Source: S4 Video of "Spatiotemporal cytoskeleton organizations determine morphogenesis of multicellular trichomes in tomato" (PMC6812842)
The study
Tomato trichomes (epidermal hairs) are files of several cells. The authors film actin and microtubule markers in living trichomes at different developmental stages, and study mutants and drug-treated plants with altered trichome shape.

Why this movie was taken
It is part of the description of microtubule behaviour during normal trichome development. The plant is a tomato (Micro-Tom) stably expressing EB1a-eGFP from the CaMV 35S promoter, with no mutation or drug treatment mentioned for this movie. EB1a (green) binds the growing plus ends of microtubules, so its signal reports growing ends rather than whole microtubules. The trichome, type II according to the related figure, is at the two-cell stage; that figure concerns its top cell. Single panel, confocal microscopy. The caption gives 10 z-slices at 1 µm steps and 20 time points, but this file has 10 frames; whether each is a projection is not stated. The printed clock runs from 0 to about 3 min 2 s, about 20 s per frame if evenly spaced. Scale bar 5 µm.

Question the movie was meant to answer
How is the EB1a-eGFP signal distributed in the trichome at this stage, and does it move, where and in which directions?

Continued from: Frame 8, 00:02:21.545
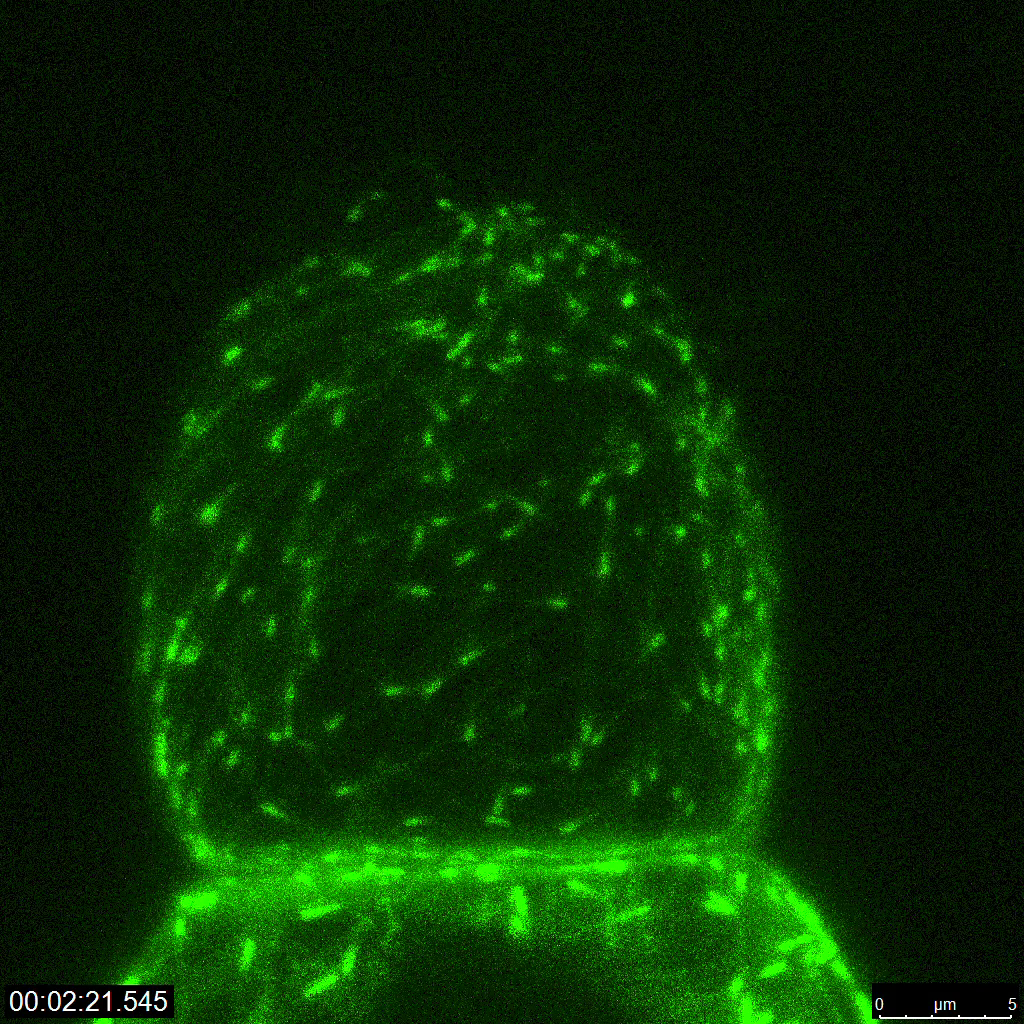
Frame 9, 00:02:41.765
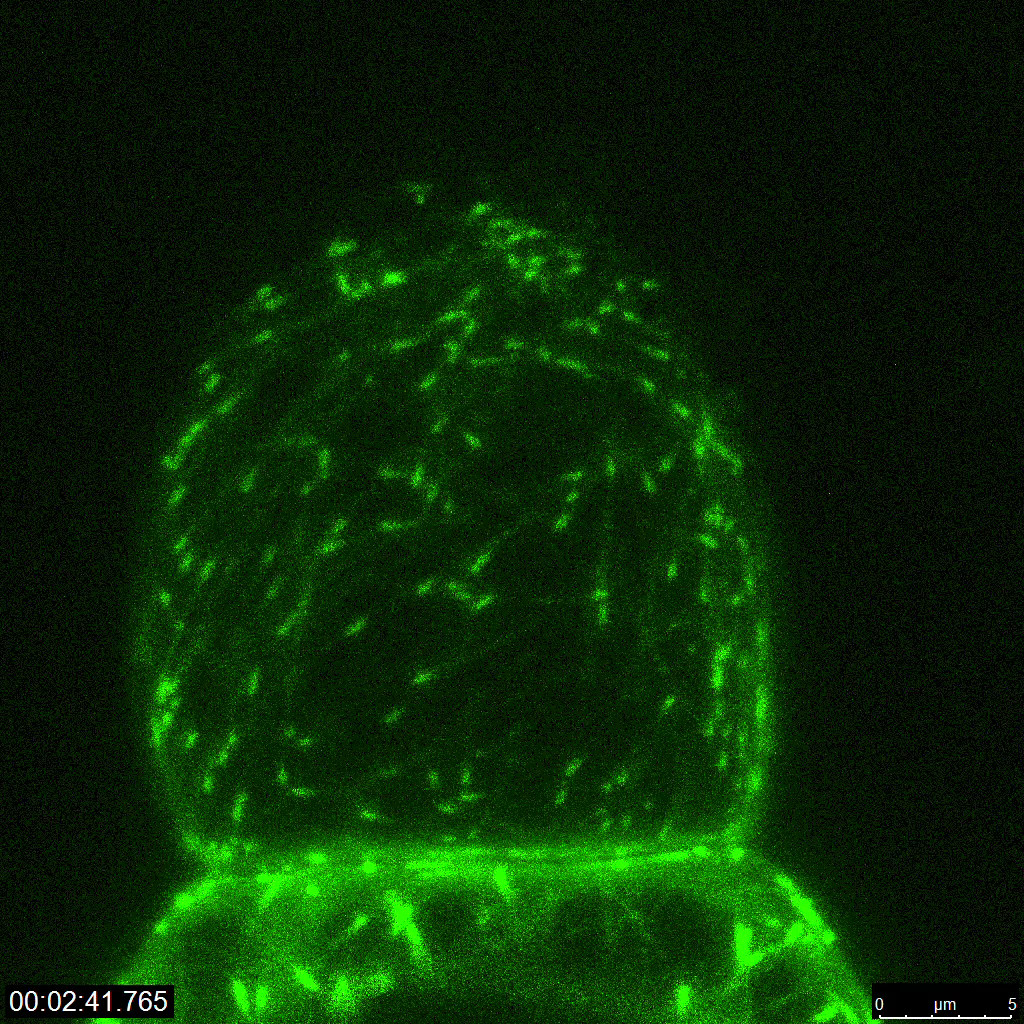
A microtubule that has been growing sideways against its neighbours has now probably met the steep path near the crowded flank. Its EB1a comet likely moved another 1.6 µm, trailing a faint line, and now overlaps that path just behind another end that has descended about 2 µm. In other plant cells, such meetings can end in crossing, bundling or shrinkage, with steep angles favouring crossing or shrinkage; crossovers there are also sites where katanin can sever the crossing microtubule (PMC10095862). The outcome is not yet visible, and overlap in a possible projection does not prove contact.

The shared oblique baseward growth persists: at least four mid-cell comets have likely successors 1.5–2 µm along their own slants. Nearer the cross wall, two comets in line probably descended 1.5 µm with their spacing kept. A second mid-cell end may also have grown toward the crowded flank, so the minority polarity may include more than one microtubule.

The apex remains hard to trace, while the cross wall still shows its parallel lines.

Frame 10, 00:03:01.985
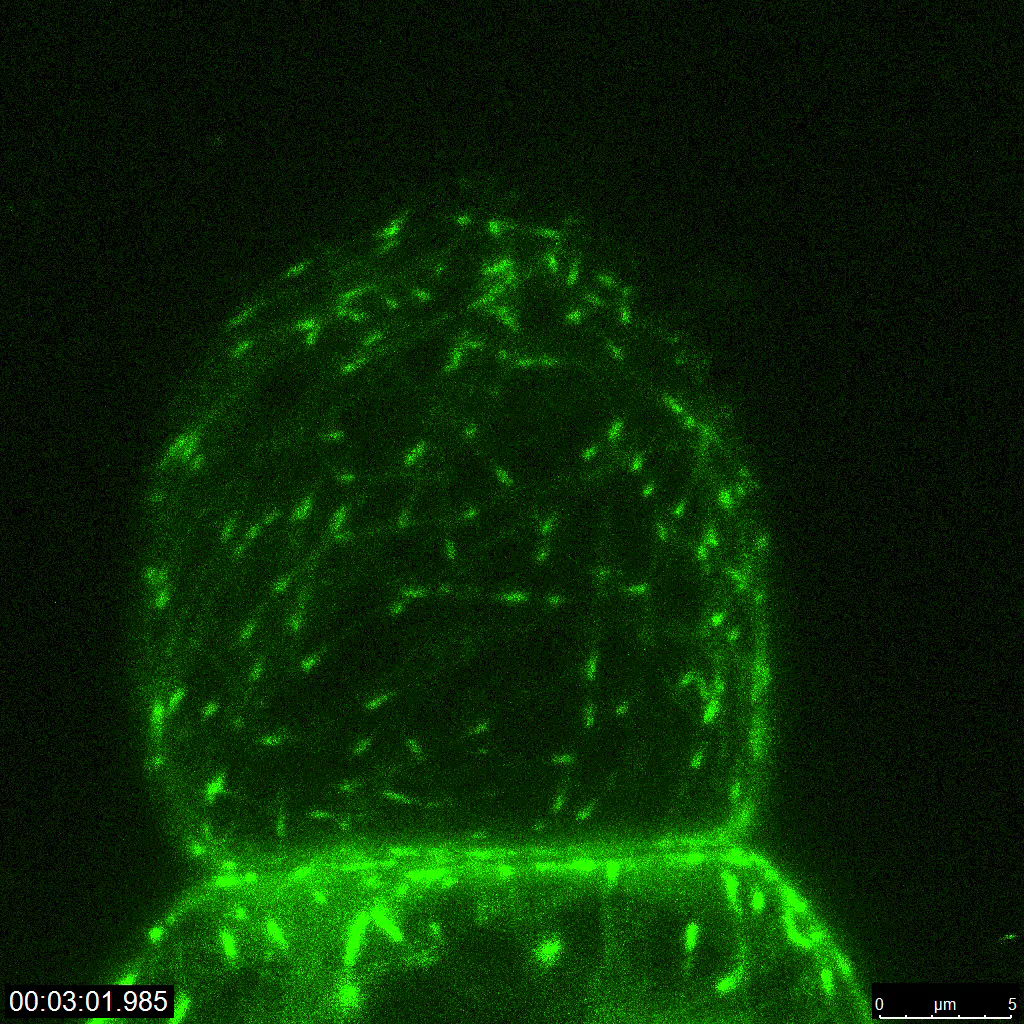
The sideways-growing microtubule has probably crossed the steep path rather than stopping there. A transverse EB1a comet now lies about 1.4 µm beyond the meeting point, while another end has likely descended the steep path by about 1.9 µm. Crossing at different depths would look the same. A second comet farther down that path would need about 11 µm/min to come from the earlier pair, so rescue or a new end is likelier.

Several comets now share one line across the mid-cell. One is the likely successor, about 2 µm on, of the second end suspected of growing toward the crowded flank, so this minority direction probably involves several ends along a transverse bundle.

Oblique baseward growth continues, with at least three likely steps of 1.6–2.1 µm. Over three minutes, the cell thus sustains distributed growth with locally shared polarity, mainly baseward where traceable, with minorities that cross the cell either way or rise toward the apex. Over the dome, matches across consecutive intervals favour sideways growth both ways, but individual ends there cannot be followed with confidence.

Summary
The top cell of this two-cell trichome keeps a cortical microtubule array whose ends turn over continuously while parts of its layout persist. EB1a-eGFP marks growing plus ends, which lie from apex to cross wall throughout. Nearly all comets change position every 20 s, and many can be followed over several frames along faint tracks, probably older microtubules or bundles. Ends likely to be the same grew at about 5 µm/min (mostly 4–6). Baseward growth is favoured on the central face from the first interval and includes oblique ends growing side by side toward one flank throughout the movie. A minority grew otherwise: one end rose obliquely toward the apex and then turned across the cell (0:40–2:01), another rose between neighbours growing the opposite way (1:20–2:01), and one grew transversely until it probably crossed a steep path (1:00–3:02). Such arrays generally guide cellulose deposition, but wall growth was not measured here. By the end the apex outline had receded about 2 µm, the top cell had dimmed by nearly half and the lower cell had brightened. Bleaching alone would not brighten the lower cell, so focal drift probably contributes, and the halving of comet number need not mean less growth.

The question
The movie answers this in large part. Distribution is clear in every frame: EB1a comets occupy the apex, flanks, mid-cell and cross-wall region, without lasting concentration at the tip. Movement is well supported: comets aligned with a possible track have successors 1–2 µm ahead far more often than chance, and the three-cell companion movie, sampled twice as often, shows similar speeds. Direction is partly resolved. On the central face, two-step matches run baseward about three times as often as chance, apexward about twice, and across toward the oblique-file flank about four times or more, though these are fewer than the baseward ones. The oblique-file flank is also mainly baseward. Over the dome, sideways growth in both directions exceeds chance, with no clear baseward or apexward bias. The crowded flank cannot be resolved, nor can movement along the cross wall. Because 20 s steps exceed the usual comet spacing of about 0.9 µm, individual matches remain probable rather than certain, and whole-cell polarity is unknown.

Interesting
1. The steep path near the crowded flank carried comets to 1:20, lost them by 1:41, and carried them again from 2:01 to 3:02. A lasting bundle may guide successive ends, by rescue or nucleation alongside it. Recurrence is fairly sure; the cause is not. Test: image EB1a with labelled tubulin and a γ-tubulin complex marker every 2–3 s.

2. Several comets lay along one transverse line almost 9 µm long at 3:02, after ends had grown sideways. This could be a local bundle beginning to reorient the array, or a brief alignment. Since transverse growth also ran the other way earlier, confidence is low. Test: film for longer, measure array orientation and wall expansion, and compare katanin-impaired plants, where severing at crossovers should be reduced.

3. EB1a comets in the lower cell look longer and brighter than those above late in the movie (about 0.8 against 0.7 µm), but not at the start. They could reflect faster growth, slower cap maturation, or bundled ends. Because the difference grows as the top cell dims and the lower cell comes into view, focal drift is the likelier cause, and confidence in a biological difference is low. Test: image both cortices rapidly at matched depth and compare comet length with growth rate.

